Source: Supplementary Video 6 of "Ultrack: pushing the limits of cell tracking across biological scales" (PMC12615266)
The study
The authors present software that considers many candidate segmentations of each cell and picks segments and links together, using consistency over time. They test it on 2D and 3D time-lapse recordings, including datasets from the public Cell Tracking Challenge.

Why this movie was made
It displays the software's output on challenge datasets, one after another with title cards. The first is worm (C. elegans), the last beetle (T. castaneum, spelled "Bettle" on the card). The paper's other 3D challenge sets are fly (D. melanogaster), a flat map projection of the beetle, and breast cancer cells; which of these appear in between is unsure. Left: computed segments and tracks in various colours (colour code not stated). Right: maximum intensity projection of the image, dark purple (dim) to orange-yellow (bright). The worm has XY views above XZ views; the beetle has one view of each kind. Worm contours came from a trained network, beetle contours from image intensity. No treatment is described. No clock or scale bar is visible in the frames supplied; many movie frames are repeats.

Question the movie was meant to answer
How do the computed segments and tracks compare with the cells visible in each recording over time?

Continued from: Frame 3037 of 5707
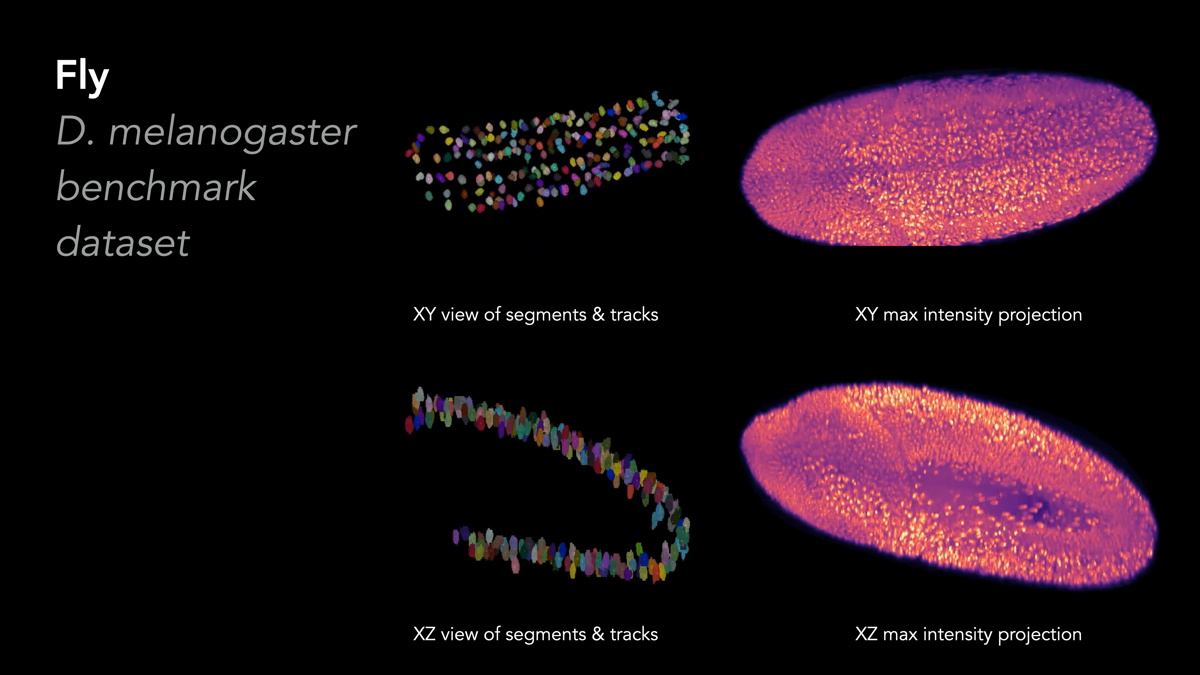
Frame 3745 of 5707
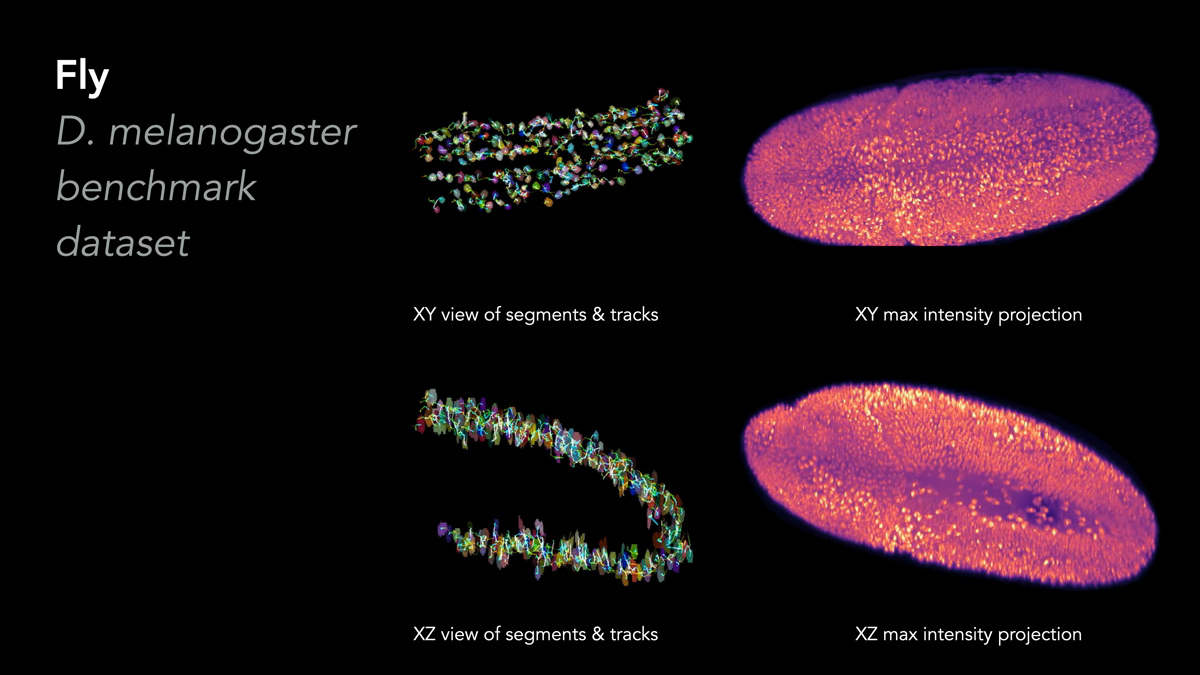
The fly germ band goes from a last, small lengthening to remodelling in place. At first the trails run along the band, and its shorter, dorsal arm creeps toward the head by about 4% of egg length, while the front of the ventral arm draws back slightly. The dorsal arm then almost stops, and later trails increasingly cross the layer. This fits the end of germ-band extension, a stage when, in other work, neuroblasts leave the surface epithelium, move inward and bud off smaller daughters beneath it.

The tracked layer thickens along both arms, and its neat rows become crowded with apparently more segments, as ingression plus division would produce. Individual divisions cannot be followed here, and poorer depth resolution could exaggerate the crosswise trails.

The head nuclei become more coarsely speckled. The very bright nuclei become sparser in the posterior trunk but not in the anterior trunk, perhaps because cells divide in patches or surface cells sink, so label is not simply fading. A notch appears at the edge of the XY view, suggesting a deepening fold. The probable amnioserosa persists between the arms, so germ-band retraction has not visibly begun.

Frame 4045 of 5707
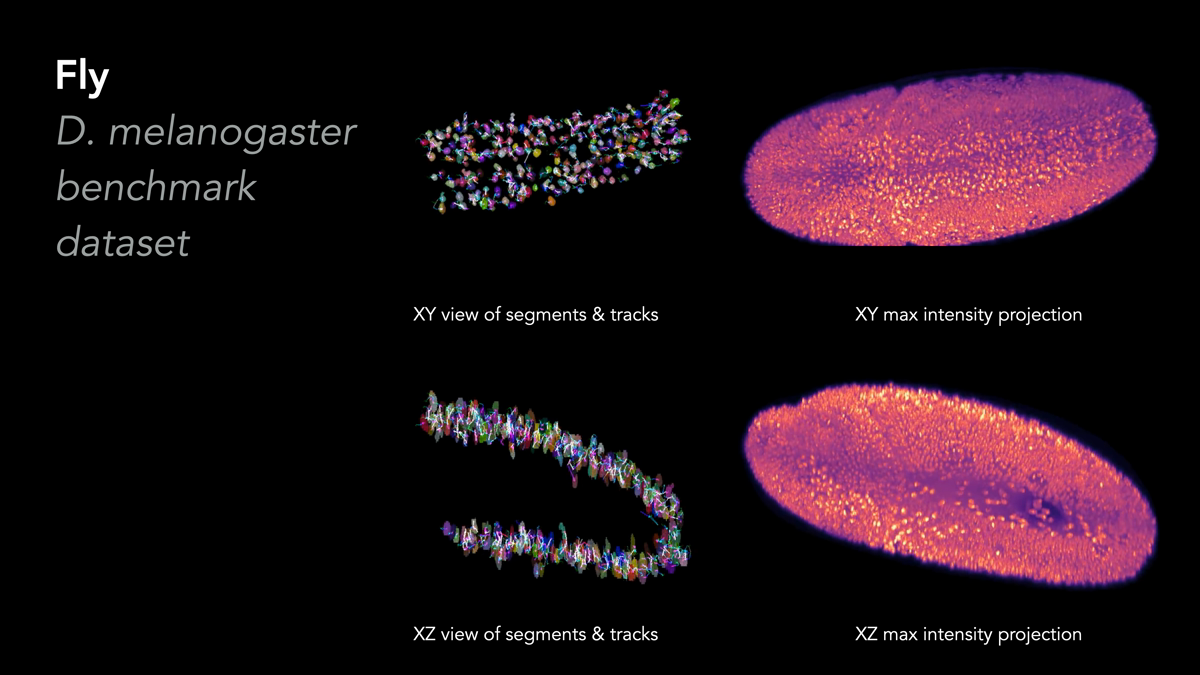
The fly's trunk stays in an extended-germ-band phase and reorganises through its thickness rather than along its length. Trails in XZ remain mostly crosswise, while in XY they are short and the cells hold their places. From midway, a few tracked cells project inward from the ventral arm and the posterior bend. This fits neuroblasts or their daughters moving inward, although they cannot be identified here, and the long straight links across the inner bend could be tracking errors.

The tracked layer becomes patchier and thinner at the bend, perhaps because cells leave the followed set or spread apart.

The probable amnioserosa persists between the arms, but its darkest part becomes smaller and more compact, perhaps because nuclei shift into it or the tissue there reshapes. The front ends of both arms draw back very slightly. Retraction should mainly carry the dorsal arm back around the posterior end, so this small shared shift does not show that it has begun.

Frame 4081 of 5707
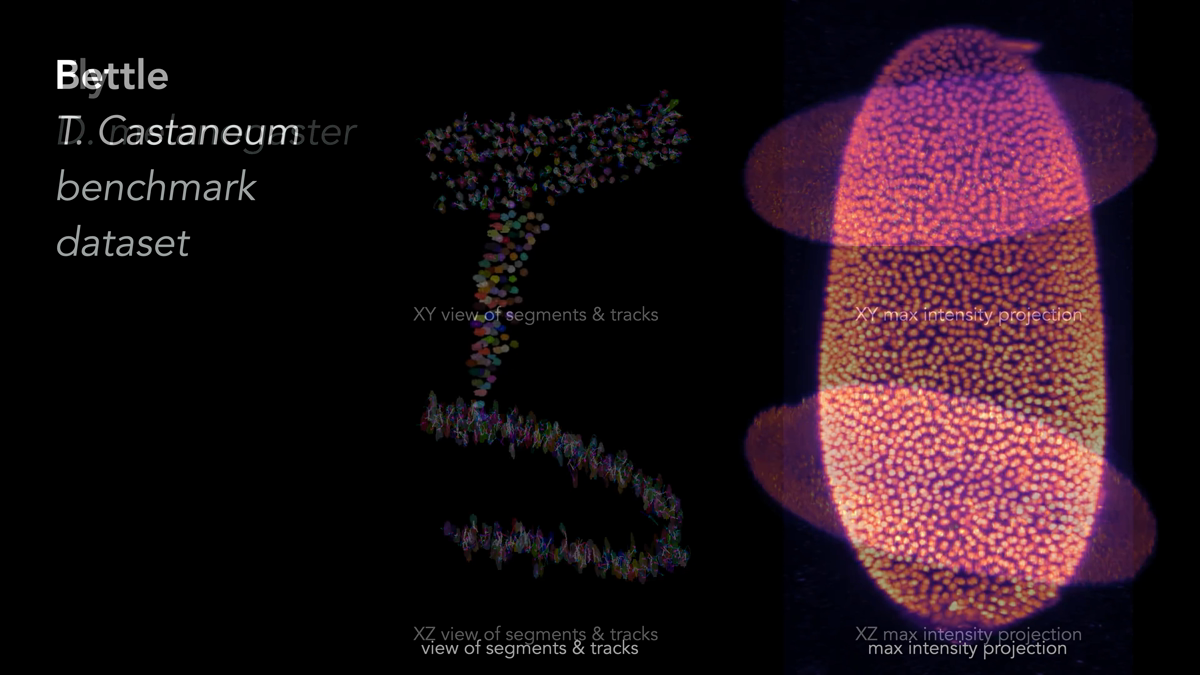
The fly embryo makes no further visible change before it fades out. Its probable amnioserosa still lies between the two tracked arms, so the fly recording ends without visible germ-band retraction.

A beetle (*T. castaneum*) embryo fades in over it. Its nuclei, probably carrying a nuclear fluorescent marker, are round, clearly separated and spread over the whole ovoid egg, with no obvious fold or furrow. This fits a blastoderm, a single sheet around the yolk, before or around the start of gastrulation. In other work, the front blastoderm becomes widely spaced serosa, an extraembryonic cover, while the germ rudiment condenses toward the posterior and ventral side. Spacing looks fairly even so far, but the fly overlay and the overlap of near and far surfaces could hide a boundary, so neither the axes nor the exact stage is settled.

The beetle segments form a narrow band along the middle of the egg's length, so probably only selected cells are shown. They show no clear trails yet.

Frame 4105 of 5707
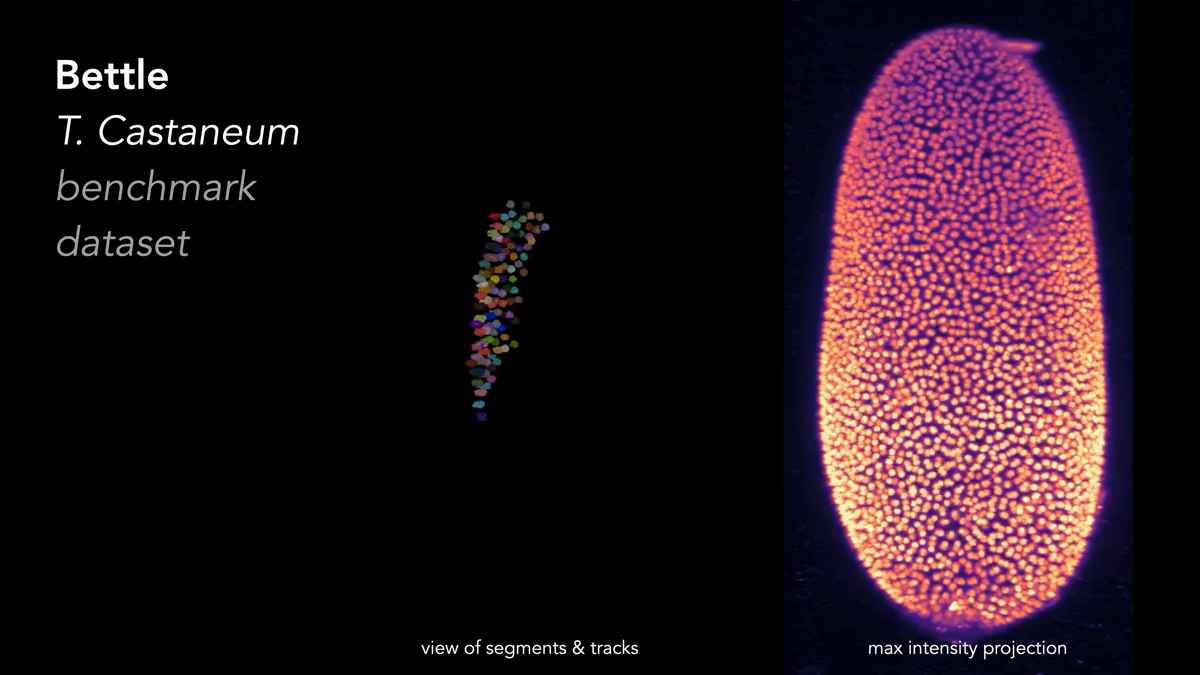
The beetle embryo shows no clear biological change: recognisable nuclei and a compact bright body at one pole keep their places while the last fly image clears, and the followed cells still carry no obvious trails.

The unobstructed view strengthens the blastoderm reading. Nuclei cover the whole egg and crowd only at its flanks, where a curved surface is seen edge-on. Nearly all are rounded, with no broad wave of mitotic plates, so most are probably in interphase. Neither a sharp boundary between widely spaced and packed nuclei nor a furrow is visible, so serosa and germ rudiment have probably not yet clearly separated, though overlap of near and far surfaces could still mask one.

Marker signal falls gradually from one end to the other. Expression or nuclear packing could differ along the egg, but uneven illumination would look the same, so this gradient does not identify head and tail. The polar body-like spot could be clustered nuclei or debris.

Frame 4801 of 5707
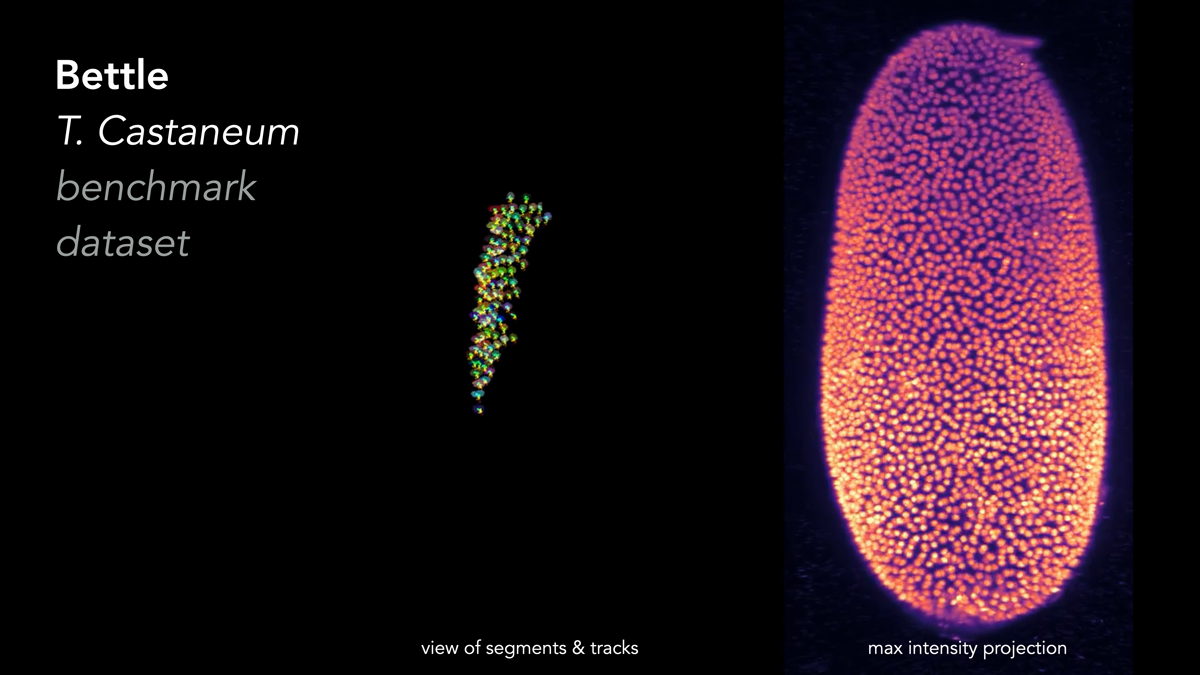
The beetle blastoderm makes small, coordinated movements while remaining a single-looking surface sheet. The followed band keeps its outline as it creeps toward the dimmer end by about one nuclear spacing, leaving only short trails. It is not alone: nuclei over most of the visible egg drift the same way by roughly half to one spacing, while the egg's outline and a mark on its edge stay nearly fixed. The whole sheet therefore seems to slide beneath a stationary egg surface, rather than the band moving through a still tissue, although opposite surfaces overlap in projection.

Across the mid-face, the gaps and short rows between nuclei gradually change shape, and some nuclei also shift sideways. Cells may be shifting relative to one another, or the near and far layers may be sliding past each other. Most nuclei stay round and no mitotic wave passes, so division is not driving the movement.

In other work, gastrulation begins with the germ rudiment contracting and the future serosa spreading. This slow drift could be an early sign, but no furrow or clear boundary in nuclear spacing has formed, so the egg's axes remain unsettled. Marker signal drops slowly and smoothly over the whole egg, perhaps from bleaching.

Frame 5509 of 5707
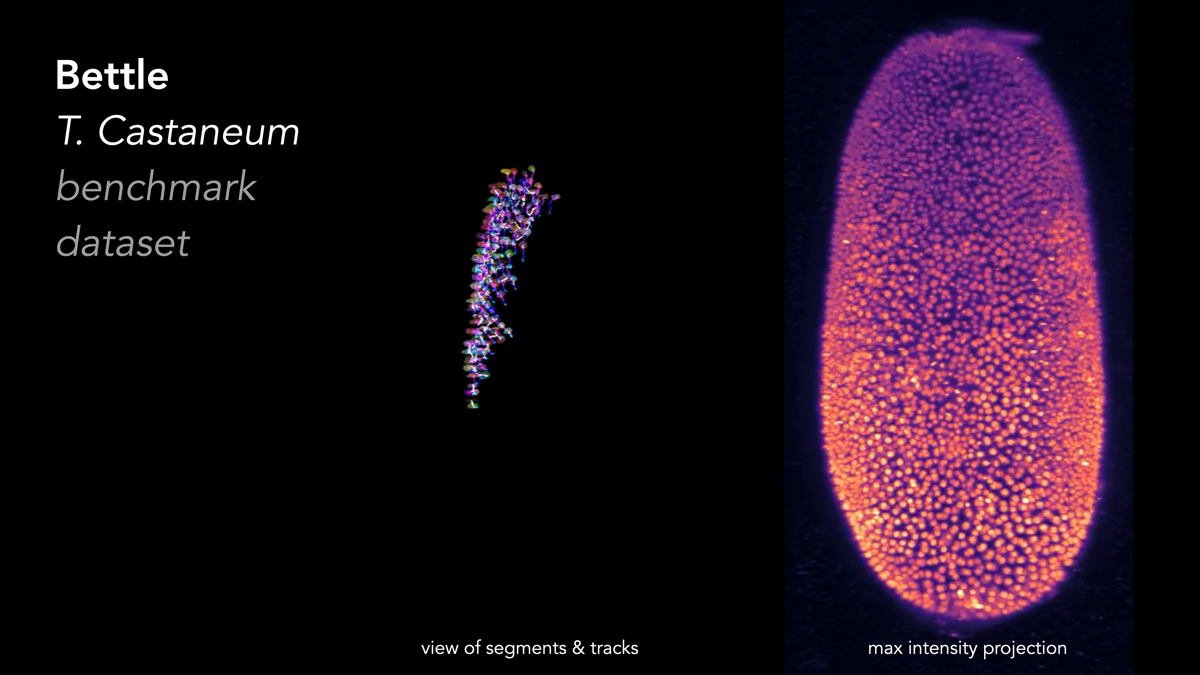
The beetle blastoderm is now dividing and rearranging together. Round nuclei give way to short bright bars, probably metaphase or anaphase plates, and then to smaller, dimmer, closely packed nuclei. Divisions start at nearly the same time in two places, beside the dimmer pole and along one flank at mid-egg level, then spread over the dimmer half and along both flanks. This is a patchy wave, not one front travelling from the dimmer end. Nuclei toward the brighter pole stay large and round, and their number does not rise. Sharing label between daughters could dim each nucleus, on top of a slow, egg-wide fall that is probably bleaching.

The tissue also stretches: the drift toward the dimmer pole stops in the brightest third, but nuclei in the dimmer third move on by more than one nuclear spacing, mostly late in the interval. The followed band lengthens to match, its leading end advancing while its other tip barely moves. Some segments look flattened, as mitotic plates would, but mother-daughter links cannot be checked.

The cap at the dimmer pole, which had bulged slightly, starts to sink. In other work, germ-rudiment cells divide and condense toward the posterior and ventral side, while cells at the posterior pole constrict into a pit; the future serosa, at the anterior, does not divide (PMC6794076, PMC7645651). The dimmer end is therefore probably posterior, and the early-dividing flank perhaps ventral. No furrow is clear.

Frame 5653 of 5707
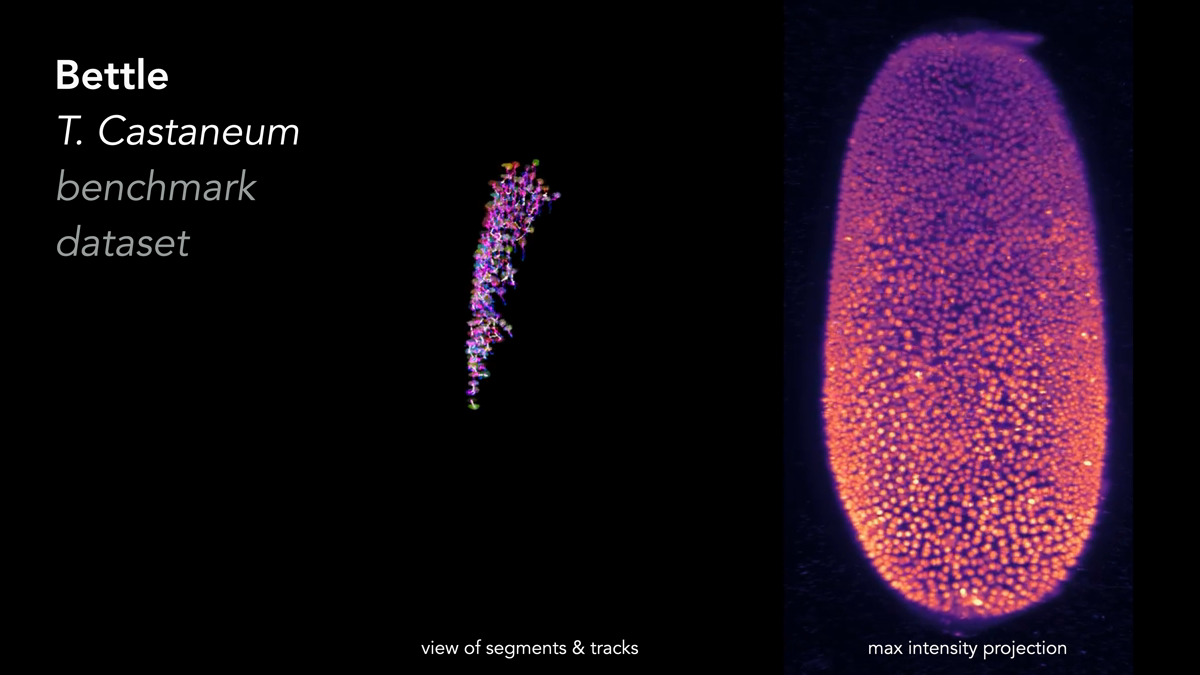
The beetle embryo's mitotic wave is subsiding while its dimmer pole flattens. Short bright bars become fewer, and many nuclei along the flanks and mid-egg now look smaller, rounder and more uniform, as expected when daughter nuclei re-form after division. The followed segments also change from flattened to more compact shapes, which fits mitotic exit, although individual mother-daughter links still cannot be checked.

The rounded cap at the dimmer pole sinks until the egg's outline there is almost straight. In other work, cells at the posterior pole constrict at this stage into a shallow pit that later deepens into the posterior amniotic fold (PMC6794076). The flattening is probably the start of that, which strengthens the reading of this end as posterior. No fold is visible yet, and the projection hides whether the surface has turned inward.

Large, bright, well-spaced nuclei persist toward the brighter end and across part of the mid-face, beside densely packed small nuclei that reach furthest toward the brighter pole along one flank. This fits a non-dividing future serosa that meets a dividing germ rudiment along an oblique border, but overlapping egg faces blur it and a late wave is not excluded.

Several very bright flank bodies stay in place throughout, so not every bright spot I counted as mitotic was one; those may be dying cells or stalled divisions.

The followed band's leading tip creeps slightly further toward the dimmer pole while its other tip barely moves, as rudiment condensation would produce.

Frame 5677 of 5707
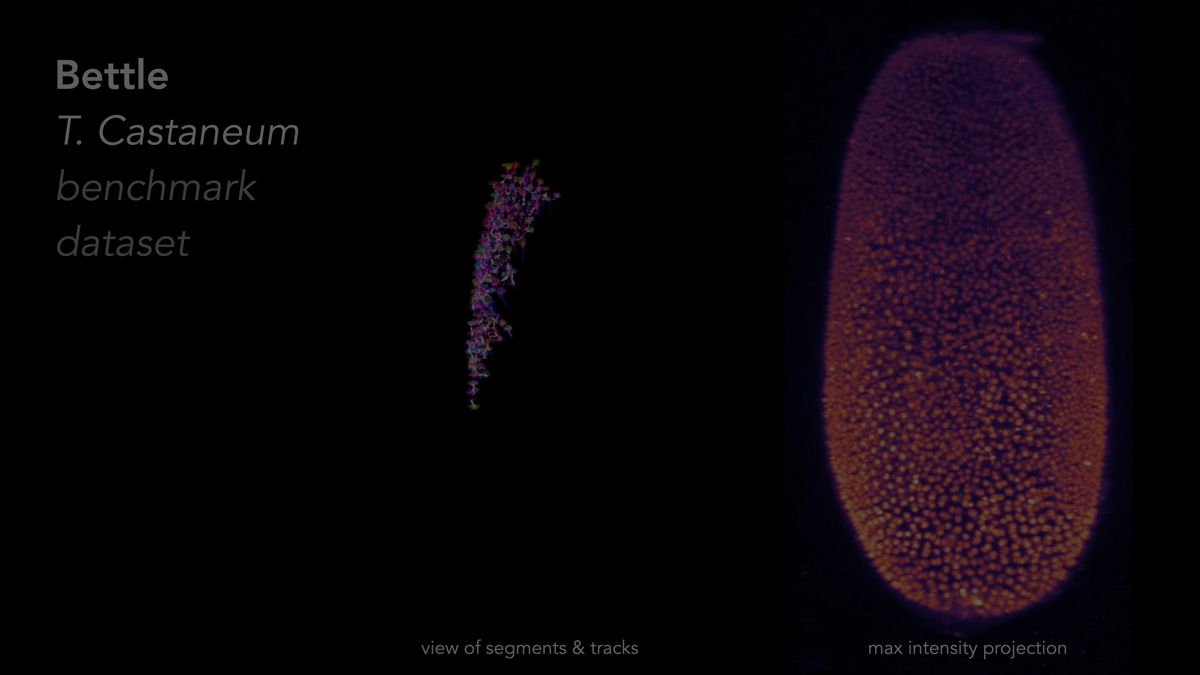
The beetle embryo makes no further visible change: recognisable nuclei, the very bright flank bodies and the followed band all keep their places while the picture fades, so the falling marker signal is not biological. The recording is probably held on one time point, so the bright bodies' persistence here does not help separate dying cells from stalled divisions.

The beetle recording therefore ends with most dividing cells apparently back in interphase and with large, spaced nuclei toward the probable anterior end beside smaller, denser ones. This fits serosa and germ rudiment beginning to diverge, but no furrow or serosal closure over the embryo is visible. It ends too early to show whether the large nuclei stay out of division, as future serosa should, or simply divide later.

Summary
Three embryos turn an egg of fixed volume into a patterned body by dividing and moving cells; probable nuclear markers show this. The worm starts with two visible nuclei (frames 145-181), probably ABa and ABp while P1 divides unseen, because P1's two small daughter nuclei then appear in the empty half. It forms a four-cell diamond whose last nucleus to divide, probably P2, marks the posterior end, and reaches about two dozen segments by 877. Broad, lineage-staggered waves take it well past a hundred nuclei by 2197 and, counting AB rounds, probably to about 350 by 2893, inside an unchanged oval. The marker builds up over most of this time; its sudden drops are imaging changes that also dim the background.

The fly (3013-4081) is probably in germ-band extension: its followed cells hook around the posterior end (3037). Lengthening nearly stops by 3745, and movement shifts into the tissue's depth, as neuroblast ingression would produce. Retraction is not seen.

The beetle starts as an evenly nucleated blastoderm (4105), and most of its sheet slides by about one nuclear spacing or less toward the dimmer pole by 4801. By 5509 cells are dividing beside that pole and along the flanks, and the tissue stretches toward it. By 5653 division subsides and the pole flattens, probably an early posterior pit, while large, spaced nuclei remain toward the other end, probably future serosa.

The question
The movie answers this partly. In the early worm, interphase nuclei have one clean segment each (181), but mitosis already causes visible failures: P2 keeps a bright, round nucleus around 361-401 while it has only a ragged fragment, and a new daughter has only a sliver around 441-461. Later segments fill the same oval as the nuclei and multiply with them (877, 2197). Crowding and overlap in projection then prevent checking individual division links, and a few long links (2893) look doubtful. In fly (3037, 3745) and beetle (4105, 5653), segments follow the layout and collective motion of part of the tissue. The challenge's reference tracks for these sets cover only selected cells (PMC10333123), so nuclei without segments are not necessarily misses. Flattened beetle segments around 5509 match mitotic shapes. No reference tracks are shown, so accuracy and error rates cannot be measured here.

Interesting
1. Several worm interior nuclei stay dim while most brighten (2197). A somatic lineage, perhaps gut, may express the transgene weakly. The dimness is clear; the identity is a guess, and depth or scattering could contribute. Tracing these nuclei back to their founder cell, alongside a second, ubiquitous marker, would test it.

2. Beetle nuclei become small and dense toward the dimmer pole and along one flank, while large ones persist elsewhere, and the dimmer pole flattens (5509-5677). Serosa may stay out of the cell cycle while the germ rudiment divides and begins to fold. I am fairly confident of the size difference and the flattening, less of the fates; a late mitotic wave could explain the large nuclei. Longer imaging with a serosa marker such as *zerknüllt-1*, a cell-cycle reporter and a membrane marker at the pole would decide.

3. Several tiny, intense bodies persist without splitting after the last worm division wave, inside the embryo and at its probable anterior rim (2893-2989). They are probably dying cells, though the rim one could be a polar body; confidence is moderate to low. Tracing their origin, and imaging *ced-3* mutants, which block most programmed deaths, with a membrane marker for engulfment, would separate these.

